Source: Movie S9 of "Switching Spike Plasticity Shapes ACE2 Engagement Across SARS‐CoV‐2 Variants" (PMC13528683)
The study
The authors use high-speed atomic force microscopy and single-molecule force spectroscopy to compare purified, prefusion-stabilised spike ectodomain trimers from the ancestral virus and nine variants.

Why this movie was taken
It is raw data for measuring spike dynamics. There are no cells or ACE2: one spike lies on mica in buffer at room temperature, in the orientation chosen for analysis, stalk up and three receptor-binding domains (RBDs) touching the mica. The variant is not labelled; the paper's listing order would make S9 Omicron BA2, but this is unsure (the file number, s005, does not match the caption number). Brightness is AFM topography, not fluorescence. Coloured dots are manual tracking marks: the paper tracks the three RBD tips (points farthest from the centre) and the spike centre. The coloured lines are probably tracks drawn by the software. Methods: 159.6 ms per image, 80 × 80 nm field, 0.8 nm per pixel. About half the file frames are repeats, so time per file frame is uncertain. Scale bar unlabelled; no clock.

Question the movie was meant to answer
How are the three RBDs positioned relative to the spike centre over time, and how far and how fast, if at all, do they move?

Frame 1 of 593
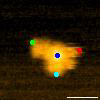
This is a single spike trimer, the protein SARS-CoV-2 uses to enter cells. Each of its three subunits has an S1 part, carrying an RBD, and an S2 part, which helps form the central core and stalk. On a virus, the RBDs hinge between a "down" state that hides much of the ACE2-binding surface and an "up" state that exposes it; after ACE2 binding and protease cleavage, S2 refolds to drive fusion. This ectodomain is stabilised before that step and has no receptor, so the experiment asks how much its RBDs move through thermal flexibility alone, although adhesion to mica may splay or restrain them.

At the start the trimer is spread into three unequal lobes around a taller core, as expected with the stalk up and the RBDs on the mica. If the frame spans the full 80 nm field, the marked tips lie roughly 23, 18 and 15 nm from the centre, at angles of about 105–140° from one another, so the threefold plan is recognisable but distorted. The intermediate-reach lobe has a streaked edge, perhaps because this RBD is loosely held and shifted between scan lines, though unstable probe tracking could look the same. One image cannot separate motion from a fixed asymmetry.

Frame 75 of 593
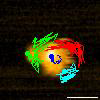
The trimer's arms are moving, so its starting asymmetry was not simply fixed. In about the first 3 s, the lobe that first reached farthest repeatedly flips some 50° toward the streaked lobe and back, often between successive images, with protein at or near its mark. It then swings the other way to roughly 35–40° beyond its start, ending about 20° from it and still about 20 nm from the centre. The streaked lobe's tip hops over a similar range, which supports it being loosely held. Both lobes and the short lobe's tip also drift around the core in one direction, so the whole trimer may partly rotate on mica, with individual arm flexing on top.

The tracks of the long and streaked lobes spread across 30 nm or more. Earlier recordings of spikes on mica reported RBDs turning about 20° per image over arcs near 160° (PMC9789309), so such sweeps are not exceptional, though the "farthest point" may switch between domains as the lobes blur into a rounder body. The centre curves around to end about 5 nm from its start, probably through sliding or stalk tilt. Thermal motion could explain this, but scanning-tip pushes could too, and up/down RBD states cannot be assigned.

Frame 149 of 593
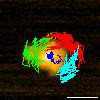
The trimer's arms now behave differently from one another, which weakens the idea of whole-trimer rotation and favours flexing of individual arms. The lobe that first reached farthest mostly stays on one side of the core, about 20 nm out, with brief excursions, so its RBD may have found a firmer hold on the mica. The streaked lobe's tip keeps sweeping along the neighbouring side. The short lobe, previously the most confined, now makes repeated reaches toward the streaked lobe, up to about 23 nm from the centre. A rigid trimer turning as one would have carried all three together.

The core shifts about 4 nm and returns, ending only about 2 nm from where it began, so little of the tip motion comes from sliding. The short lobe's longest reaches enter territory the streaked lobe used earlier, so the tracked point may have switched between arms. Streaks persist intermittently between these two lobes, consistent with weakly held domains or probe disturbance. None of this identifies an up or down RBD.

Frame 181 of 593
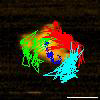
The trimer now shifts as a whole, probably because part of its hold on the mica gives way. The core creeps at first, then jumps, settling about 10 nm from where the interval began. The firmly held long lobe moves about 8 nm the same way, yet stays about 20 nm from the centre. The streaked lobe extends on the leading side, its tip about 17 nm out. Stalk tilt alone would move the peak but not these lobes, so sliding fits better, with thermal release or a scanning-tip push as possible causes.

The short lobe's side lags: protein still extends there just after the jump, then withdraws, as if that contact let go last. Before this, its tip had reached away from the streaked lobe, widening its sweep to roughly 115° around the core, about the third of a circle that each RBD covered in earlier recordings of spikes on mica (PMC9789309). The earlier view that sliding adds little no longer holds here: RBD motion must be measured relative to the moving centre.

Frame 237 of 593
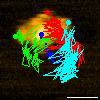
The trimer's short arm swings to the far side of its range, next to the streaked arm, as the whole molecule slides farther in the same direction as before. The core steps about 5 nm early on, as protein withdraws from the short arm's original side. That protein returns while the core holds its new place, so the earlier idea that this contact simply let go last was premature; the arm probably detaches and rebinds.

By the end that side is empty. The short arm's tip is about 24 nm from the centre, making it the longest arm, and only about 50° from the streaked arm. Because both arms show as separate ends, a real swing of perhaps 55° is likelier than swapped labels. That angle is within what earlier recordings reported for RBDs on mica, but the reach exceeds their 10–20 nm (PMC9789309), so extension of the whole S1 arm, tilt of the trimer or pushing by the probe may add to it.

The long arm stays about 20 nm out throughout, moving with the core as the steadiest part of the trimer.

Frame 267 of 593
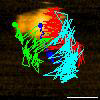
The trimer keeps sliding in the same direction, more gradually than in its earlier jumps. The long arm steps about 5 nm first and the core follows, ending about 7 nm from where it started. The arm still reaches about 20 nm out and barely changes direction, so the pair mostly translates rather than rotates. Repeated small losses and gains of mica contact could produce this creep, as could steady pushing by the probe.

Protein reappears at the trailing edge, then thins and withdraws as the core advances, again fitting detachment and rebinding there. The short arm's marked tip briefly jumps toward the streaked arm, then returns to that trailing side, now only 13–15 nm from the centre, a swing of some 70–80°. Some protein remains where that tip had been, so the tracked point may have passed between domains; this weakens my earlier preference for a real swing. The final tip position is obscured by its track.

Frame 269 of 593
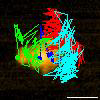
The trimer most likely did not move itself here. Between two successive images, the whole molecule returns about 25 nm toward the middle of the field, reversing its earlier travel and stopping roughly 14 nm from where the core stood at the start of the movie. The long arm shifts with the core, remaining 18–20 nm out at nearly the same angle, so the trimer keeps its overall arrangement. Such a sudden return from near the field's edge fits recentring of the scan better than all three arms releasing and rebinding. There is no landmark on the bare mica here to prove it, but in a companion movie of the study a neighbouring particle shifts along with the spike at just such jumps.

My earlier account of creep on the mica may therefore have been too confident: slow stage drift could have contributed.

After the jump, the core barely shifts, while the long arm's tip swings about 4 nm, or 10°, around it, a modest local flexing. Protein again projects on the short arm's side, but tracks obscure the other two tips.

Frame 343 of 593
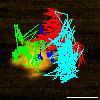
The trimer now holds its place while its arms flex, so their motion can be read more directly. The core stays within about 2–3 nm, which argues against steady stage drift as the sole cause of the earlier creep. The long arm gradually extends from about 18 to 21–22 nm, its tip usually ranging over some 30° around the core. It is not firmly pinned: midway it folds in to about 15 nm and swings some 45–50° toward the streaked arm, then is back at its old place within two images, about 0.3 s. Such quick, reversible excursions fit loosening within S1 or a slipping and recaptured mica contact.

The protein projecting from the former trailing side sweeps roughly 40° toward the long arm, then thins into a faint patch partly separated from the body, as a weakly held domain or one disturbed by the probe might. New tracks instead place the streaked and short arms elsewhere around the core, with none following this patch. It could therefore be another S1 domain, such as the N-terminal domain, or a tilted stalk, so my earlier assignment of protein on that side to the short arm was unsafe.

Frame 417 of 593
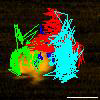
The trimer moves again, this time roughly opposite to its earlier slide, so a steady one-way stage drift is an even less likely cause of the creep. The core moves about 8–9 nm toward the side of the faint patch over roughly the first two-thirds of the interval, then drifts slightly back. The long and streaked arms' tracks extend the same way, suggesting shared translation, with renewed sliding, stalk tilt or probe pushing as possible causes.

The faint patch nearly vanishes, then returns as a broad bulge continuous with the body, before narrowing to a faint projection. That supports a flexible part of this trimer that is intermittently captured on the mica, though its domain identity remains unclear.

The long arm's tip slips more than 10 nm along the margin, and streaks appear beside it. Its mica contact has probably loosened, so the firm hold I proposed earlier was not lasting. The short arm's current tip is hidden by tracks.

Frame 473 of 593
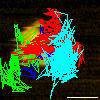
The trimer's arms rearrange around a sliding core, then the whole molecule is displaced. The faint projection fills into a thick lobe with the long arm's mark at its edge. It may therefore belong to that arm rather than being a separate domain or tilted stalk, as I suggested. The lobe then merges into a broad body, as mica contacts probably form and release.

The core moves 5–7 nm toward that lobe, then 8–9 nm sideways. Protein bulges ahead of it to the field edge while the opposite lobe withdraws, fitting contacts gained in front and lost behind, though probe pushing could do the same. Any arm reach there is a minimum because the field cuts it off.

Late in the interval, the core snaps back 11–12 nm within one image as the bulge ahead of it vanishes, as if the leading contact had given way. The short arm then stretches over four images to another edge of the field, at least 20 nm from the core. In the next image the body appears more than 20 nm away, toward mid-field, leaving its old site empty. This resembles the earlier probable recentring, though release and rebinding remain possible. Tracks hide the core, so the new arm positions cannot yet be read as RBD movement.

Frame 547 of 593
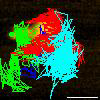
The trimer settles after its displacement and flexes around a core that drifts by only about 5 nm, so this stretch reads arm motion better than the last one. Early on, between two successive images, protein vanishes from the long arm's side and from the side opposite the two marked arms described here. On the long arm's side it stays thin for about 3–4 s, then spreads broadly for an image or two and later persists, as if this arm let go and took several attempts to rebind.

The long arm, if its mark still follows the same domain, sweeps about 60° around the core, then reaches to roughly 25–28 nm late in the interval. Protein surrounds the mark there, so the reach is probably real, perhaps S1 loosening and catching fresh mica, or a probe push. A neighbouring arm's tip swings more than 10 nm along the margin toward it. The third arm's mark briefly crosses to another side, where tracks hide whether protein followed.

Unequal travel around a slowly drifting core argues for independent arm flexibility rather than whole-trimer rotation. The sweep is ordinary for RBDs on mica, but the reach exceeds the 10–20 nm reported before (PMC9789309), and it shows no up or down state.

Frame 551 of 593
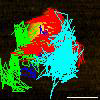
The trimer's long arm withdraws from its extended reach, so that extension was brief and probably not a firm new catch on the mica. Its tip first pulls in by about 3 nm, then swings roughly 25° around the core to about 18–21 nm out, with protein still around the mark. In the next image the protein outside the tracks on that side is gone, and the body beside the core appears taller. The arm may have folded back against it, but the old tracks cover that side, so they hide both the final tip and how far the arm retracted.

The core shifts by no more than a few nanometres, too little for sliding to account for the retraction. A weakly held S1 arm releasing and recoiling fits best, though a push by the probe could look the same. Faint protein also appears at the margin beside the neighbouring arm, too briefly and too close to the tracks to assign to a domain.

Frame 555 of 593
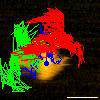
The trimer's arms fluctuate around a steady core, then the whole molecule appears about 24 nm away between two successive images, leaving its old site empty. As with the earlier large jumps, recentring of the scan is likelier than all contacts releasing and rebinding, although sliding remains possible. The new layout roughly preserves the last one, with protein reaching about 18–20 nm on two opposite sides, but tracks hide too much to confirm a rigid shift.

Just before the jump, protein on the long arm's side pushes out to about 25 nm from the core within one image. The retraction I described was therefore short-lived, under a second, as a loosely held S1 arm recatching the mica or a probe push could explain. One image earlier the streaked arm's tip also reaches out to roughly 24 nm and then draws back, so two arms extend in turn rather than together.

The short arm's tracks vanish early, so that arm can no longer be followed by its mark. They uncover bare mica over most of the area they had covered, with streaked protein at the body's margin on that side, 17–20 nm out. The streaks suggest a weakly held domain, perhaps the short arm itself, and none defines an RBD state.

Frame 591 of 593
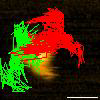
The trimer ends the interval with its core nearly still and its arms still catching and releasing. The tall peak, glimpsed between tracks, shifts by no more than a few nanometres. The projection reaching away from the tracked arms withdraws within an image or so, as protein gathers roughly at right angles to it into a narrow arm 21–24 nm from the core. This arm swings about 50° around the core within two images, some 0.3 s, and partly back in the next. It then broadens into a rounded lobe about 18–20 nm out, which thins and streaks, spreads again and ends streaked at about 19 nm. The first projection briefly reappears, but that side ends as bare mica.

Such shape changes fit one or two S1 arms merging and parting as mica contacts change. The streaks suggest domains hopping between scan lines, though probe pushing could do the same.

On the opposite side, protein briefly appears beside a marked tip about 27 nm out, then vanishes. Earlier recordings put RBDs 10–20 nm from the centre (PMC9789309), so whole-arm extension or disturbance is likelier than RBD movement alone. With the short arm's tracks and finally the centre's gone, and three arms no longer separable, the final image assigns no RBD position or state.

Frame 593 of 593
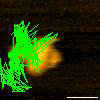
One of the trimer's arms probably catches the mica again beside the core, on the side I had described as ending bare; the trimer was still rearranging there. Protein first reaches out in separated streaks, fitting a domain that holds during some scan lines and slips during others. By the final image it forms a continuous lobe about 17 nm from the core, so the contact has probably steadied. The lobe it came from loses its far end and remains as a shorter one roughly 90–100° away, as if two merged S1 arms had parted, though a probe push could do the same. The visible peak moves only 2–3 nm, so sliding explains little of this.

With another set of tracks gone, the trimer also shows a projection about 19 nm out and faint protein beyond 25 nm on the opposite side, whose timing the tracks had hidden. Four possible ends on three subunits suggest that N-terminal domains or a tilted stalk also contribute, so the farthest point is not reliably an RBD, and no up or down state can be assigned.

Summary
The SARS-CoV-2 spike trimer carries three S1 arms, each including an RBD, around an S2 core. Here the prefusion-stabilised ectodomain, without ACE2, flexes while adhering to mica. Every file frame here is a distinct scan rather than a repeat, so at 159.6 ms per image the movie lasts about 95 s.

The trimer begins as three unequal lobes (frame 1, 0 s). Within 3 s the long and streaked arms flip back and forth between images, and the arms then swing unequally around a fairly steady core (to frame 149, about 24 s). The whole molecule slides in steps as protein at its trailing side withdraws and returns (frames 149–267, about 24–42 s). After a jump between frames 267 and 268, probably scan recentring, the core holds still while the arms flex (to frame 343, about 55 s). The trimer then slides again and rearranges its lobes, and its short arm stretches to the field edge (frames 343–471, to about 75 s). Two more apparent jumps (frames 471–472 and 554–555) probably also reflect recentring. Between and after them, arms extend, fold back, extend again, merge and part, and one catches the mica again by frame 593. Thermal motion and probe pushing remain hard to separate.

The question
The movie answers it partly. Frame 1 shows the arrangement best: tips about 23, 18 and 15 nm from the centre, about 105–140° apart. The arms do move relative to the core. With the core steady, the long arm's tip usually ranges over about 30° and extends by 3–4 nm, with at least one 45–50° excursion that reverses within 0.3 s (frames 269–343). Later it sweeps about 60° and reaches roughly 25–28 nm (frames 473–547), pulls in by frame 549, and pushes out to about 25 nm again at frame 554. In about the first 10 s, while tips are visible, the long and streaked tips typically turn by about 10–20° per image, close to the 19–24° per 154 ms, with total arcs near 160° per RBD, reported earlier for spikes on mica (PMC9789309). Jumps of about 50° also occur between successive images, in 0.16 s or less, so their true speed is unresolved. Because tracks hide tips, marks may switch domains, and some reaches exceed the 10–20 nm reported there, later RBD motion and all up or down states remain undetermined.

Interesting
1. The trimer's arms differ in mobility: one stays mostly about 20 nm out while the others sweep (frames 75–267), then folds in briefly (frames 300–301) and slips by frame 417. Unequal mica adhesion is likelier than built-in asymmetry. I am moderately sure of the difference but not its cause. Disulfide-locked RBDs and altered surface charge, across many trimers, would test this.

2. The trimer shows a partly separate patch (frame 343) that later rejoins the body, and four possible ends at frame 593. An N-terminal domain or tilted stalk may contribute; I have low confidence in either. Domain-specific Fabs or N-terminal-domain deletion would test it.

3. The trimer's slides coincide with protein withdrawing behind it and sometimes bulging ahead (frames 149–267 and 417–466), and when the forward bulge vanishes the core snaps back 11–12 nm within one image (frames 466–467). It may creep by exchanging weak contacts, which could inform how multivalent spikes explore surfaces, though that extension is a guess. I have low to moderate confidence. Landmarks fixed to the mica, with varied scan direction, force and salt, would separate creep from drift or pushing; in a companion movie a neighbouring particle already shows that some large jumps are shifts of the scan.

